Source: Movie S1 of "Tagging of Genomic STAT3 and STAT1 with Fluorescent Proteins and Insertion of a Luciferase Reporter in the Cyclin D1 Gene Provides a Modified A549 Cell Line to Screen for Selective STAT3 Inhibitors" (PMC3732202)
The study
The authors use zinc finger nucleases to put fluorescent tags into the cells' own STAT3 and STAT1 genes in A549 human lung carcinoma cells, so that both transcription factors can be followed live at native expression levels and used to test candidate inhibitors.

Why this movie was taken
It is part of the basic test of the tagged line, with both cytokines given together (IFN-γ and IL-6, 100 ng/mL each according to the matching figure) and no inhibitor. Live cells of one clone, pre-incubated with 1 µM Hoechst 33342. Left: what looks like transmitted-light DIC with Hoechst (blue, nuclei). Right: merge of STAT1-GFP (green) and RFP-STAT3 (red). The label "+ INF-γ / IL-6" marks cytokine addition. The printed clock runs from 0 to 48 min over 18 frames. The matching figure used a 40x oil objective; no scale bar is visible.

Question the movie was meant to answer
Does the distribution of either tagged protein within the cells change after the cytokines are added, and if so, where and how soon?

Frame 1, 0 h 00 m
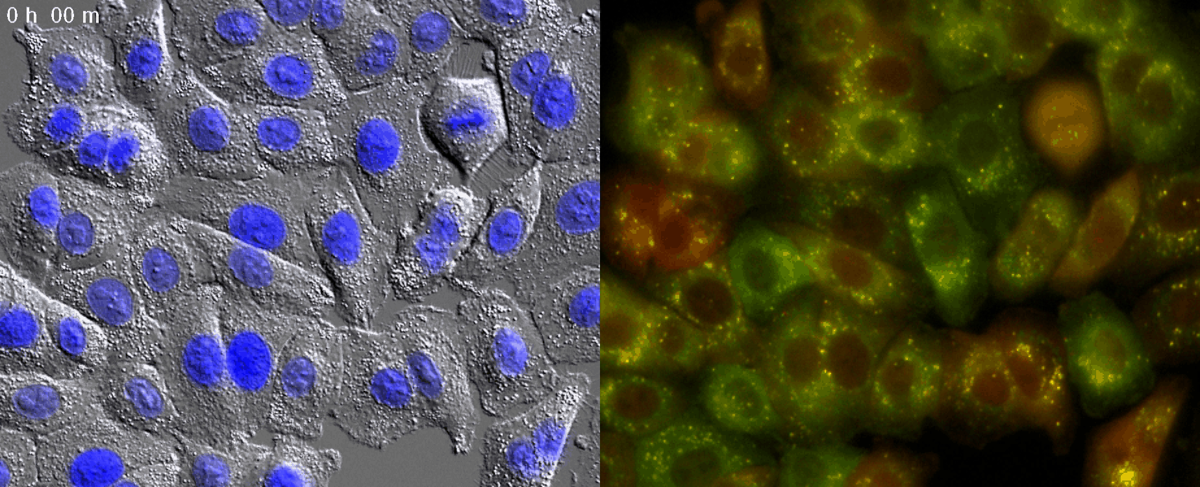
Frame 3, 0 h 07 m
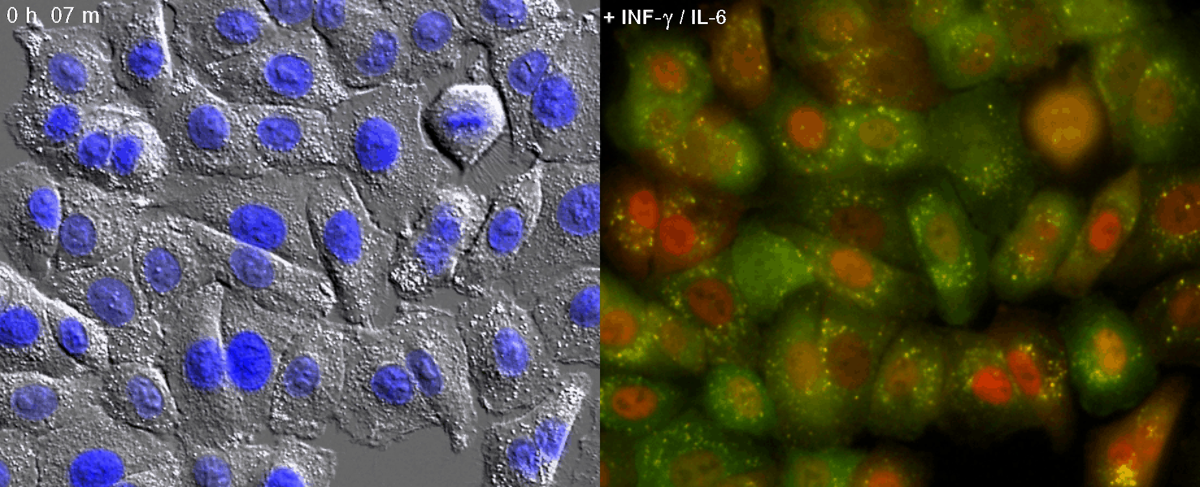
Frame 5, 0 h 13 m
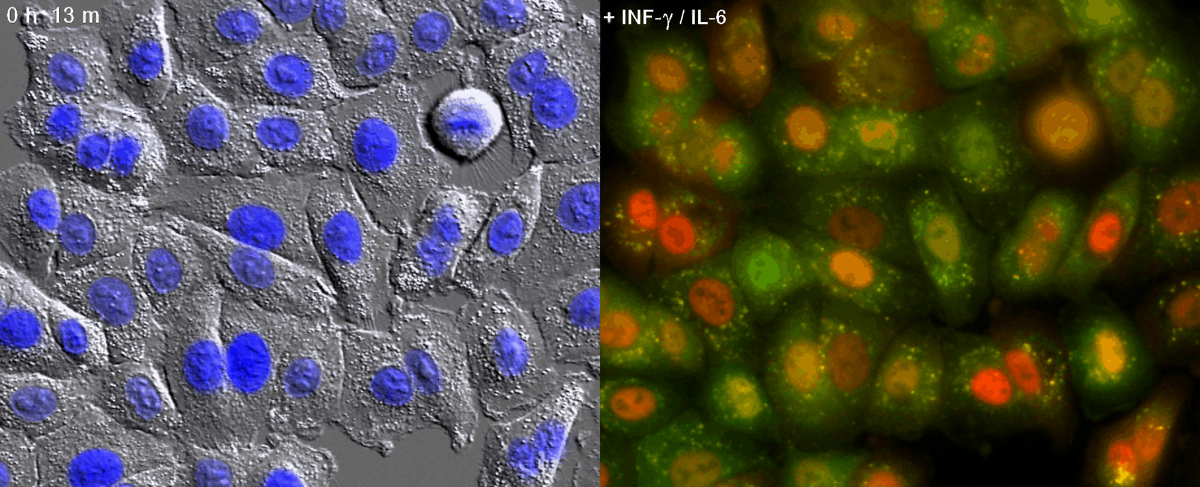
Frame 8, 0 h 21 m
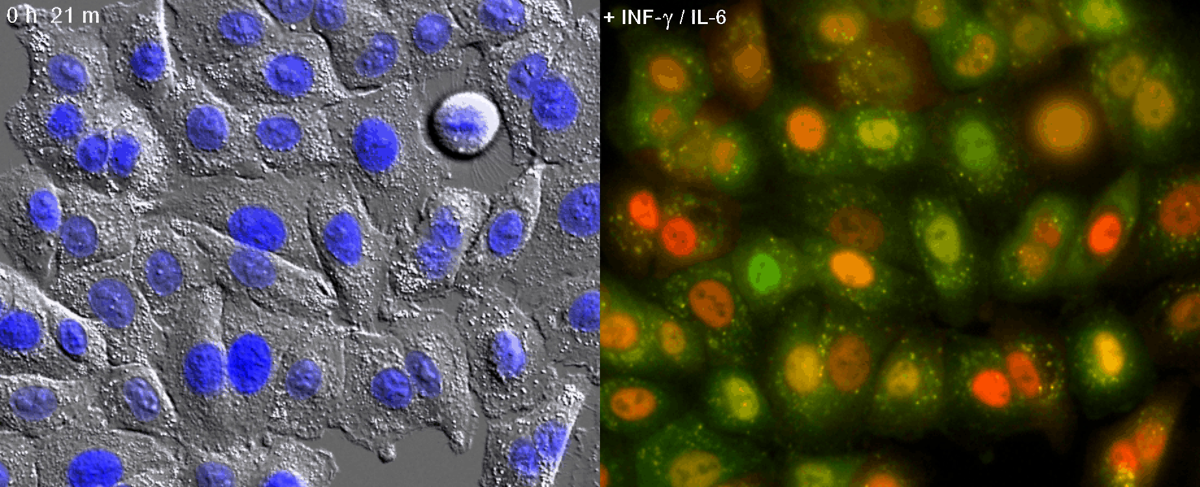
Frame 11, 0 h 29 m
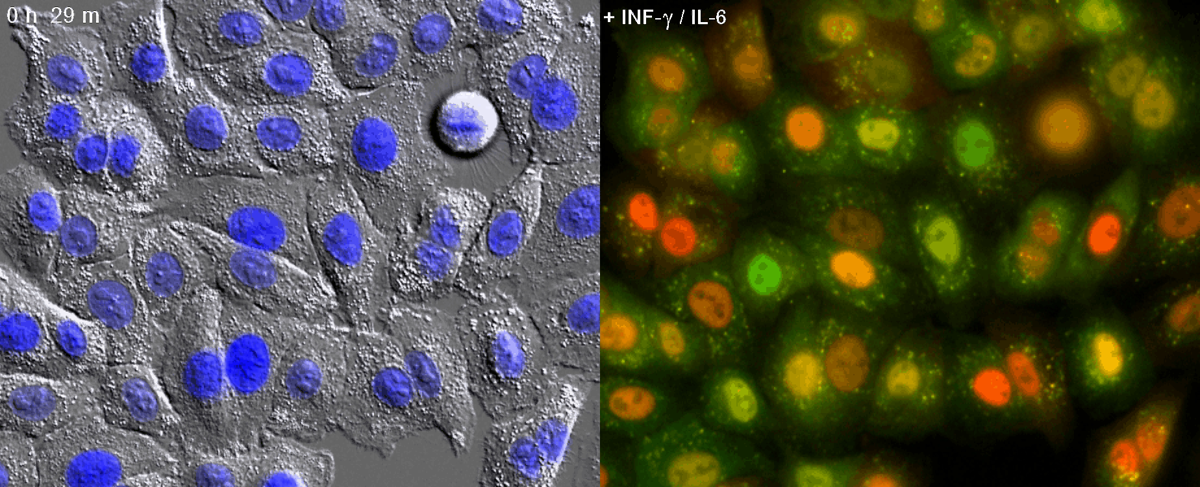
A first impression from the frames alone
STAT1:STAT3 balance varies strongly within one clone, and similar cells sometimes sit side by side. Seen: neighbours range from almost only STAT1-GFP to mostly RFP-STAT3, and the balance is present before cytokine. Two STAT3-rich sets are adjacent nuclei, consistent with sisters or binucleate cells. Inference: the ratio may be a slowly varying, inherited state that sets which programme a cell runs when both cytokines arrive. Because the tags report only edited alleles, an allele-expression or copy-number difference in aneuploid A549 cells could look the same without changing total protein.

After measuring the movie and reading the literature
Tagged STAT1:STAT3 balance differs between cells of one clone
In four fields of one cloned cell line, cells differ clearly in the balance of two tagged signalling proteins, and the balance before stimulation predicts which colour later dominates the nucleus, but inheritance and total protein amounts were not tested.

What this material cannot test comes first: total STAT1 and STAT3, tagged-allele number in each cell, and lineages over several divisions. The inherited-state idea is therefore open, and its nearest proxy mostly failed.

The variation itself is real. A549 cells of one clone carry GFP on STAT1 and RFP on STAT3. In Movie S1, 39 Hoechst-marked nuclei span about 6.8-fold in red-to-green ratio at 26 min, the middle 80% of 35 merged cells spanning 2.9-fold. The cytoplasm already differs about two-fold before cytokine, and that ratio predicts later nuclear colour with rho about 0.7. The same spread and prediction appear in S2, S3 and S4, so in 4 of 4 fluorescent movies. "Almost only STAT1" is too strong: the greenest cell still holds red signal.

Two controls argue against channel bleed. IFN-gamma alone in S2 adds 55 units of nuclear green and 5 of red; IL-6 alone in S3 raises red while green stays flat. Late red and green are uncorrelated across nuclei in all four movies. Early signals are not fully independent, though (rho 0.35 in S1 nuclei), and changes in S2 correlate weakly (rho 0.37).

Side-by-side likeness is weaker. In S1, 9 touching pairs are more alike than shuffled ones (p about 0.001). Some are probably two nuclei of one cell; 5 pairs with a boundary, judged by eye, still match (p=0.012), borderline without the red pair. With hand-picked nuclei, S2 (7 pairs, p=0.19) and S4 (3 pairs, p=0.23) show no significant likeness, and 3 of the 7 S2 pairs differ by more than 0.7 log2 units. A positive automatic result was fragments of single nuclei. One division in S3 gave daughters at 0.73 and 0.77, as equal sharing of the mother's protein would; both were also poor at bringing STAT1 into the nucleus.

The paper states that A549 has at least three copies of each gene, some untagged, and that only the alpha form of STAT1 is tagged; most phosphorylated STAT1 is untagged. Tag balance need not equal total balance. The authors plot population means; the spread is visible in their overlays without comment that I found.

STAT3 variation among cells of one line, and its effect on IL-6 signalling, is published (PMC6338669). The two-protein version is a modest new case. Ordinary noise with equal partition is most likely (about 60%), tagged-allele differences next (about 25%).

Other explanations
1. Unequal tagged-allele copy number or activity in aneuploid A549. For: at least three copies of each gene, unstable genome, tagged and untagged copies coexist; pSTAT1 is mostly the untagged band, total STAT3 shows both bands. Would also be heritable. Against: nothing direct; ratio unrelated to Hoechst or area in S1, which are weak measures. Not excluded, about 25%.
2. Optical artefact (bleed, focus, haze, display scaling, autofluorescent puncta). Against: single-cytokine phases move mainly one channel; no x/y trend; medians suppress puncta; single-channel published images show the same cells. For: weak red-green correlation of changes in S2, radius trend p=0.07, display-scaled frames. About 5% as cause of the spread; it may inflate neighbour likeness, since haze from a touching nucleus was not modelled.
3. Binucleate cells counted as neighbours. No clear DIC boundary in 24/25, 41/42, perhaps 36/37. Pair 20/21 has one. Five boundary pairs still match, but my boundary calls were not blind.
4. Differences in import or response rather than amount. Against as sole cause: the ratio differs in cytoplasm before cytokine. May contribute, as rho is about 0.7 and the S3 daughters stayed STAT1-poor in the nucleus.
5. Slowly varying inherited ratio that selects the response programme (first reader). Its own refutation test, sisters no more alike than random pairs, was only possible for one pair, which passed; the neighbour proxy failed in 2 of 3 movies. About 10%.
6. Mixed clone. The line came from single sorted cells; drift in passage could restore diversity. Untested.

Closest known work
Nearest, opened (selected passages): PMC6338669. Flow cytometry and STAT3-CFP show STAT3 amount varies strongly between cells of one mouse fibroblast line, independent of stimulation, rises with cell cycle, and limits IL-6 signalling. Same: stimulus-independent STAT3 spread affecting response. What is left as new: a second STAT measured in the same live cell, a pre-cytokine ratio that predicts later nuclear balance, and one tracked sister pair.
Openings only, not opened: PMC8444181 (heterogeneity in IL-6 JAK/STAT, SHP2); PMC2958823 (two endogenously tagged proteins in single human cells, other pathway); PMC8099432 (STAT competition for receptor motifs); PMC10350821 (heritable IFN-gamma priming without altered STAT1 import); PMC13307960 (heritable TLR4 gene states in macrophage clones, preprint). That sisters share protein levels for a time is established knowledge from memory; my search did not retrieve the classic papers.

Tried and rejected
Automatic masks in S2-S4 split single nuclei, so their short-distance likeness (p 0.0007-0.006) is false; with hand-picked nuclei it vanished in S2 and S4. S4 clustering at 75-120 px also vanished (p=0.30). Cell cycle by Hoechst and area: no relation, a weak test. The S1 dividing cell has equal halves (R,G 148,108 and 150,111, frame 18) but is still at cytokinesis, so it shows even partition only. Full independence of red and green: rejected, since early S1 nuclei correlate (rho 0.35).

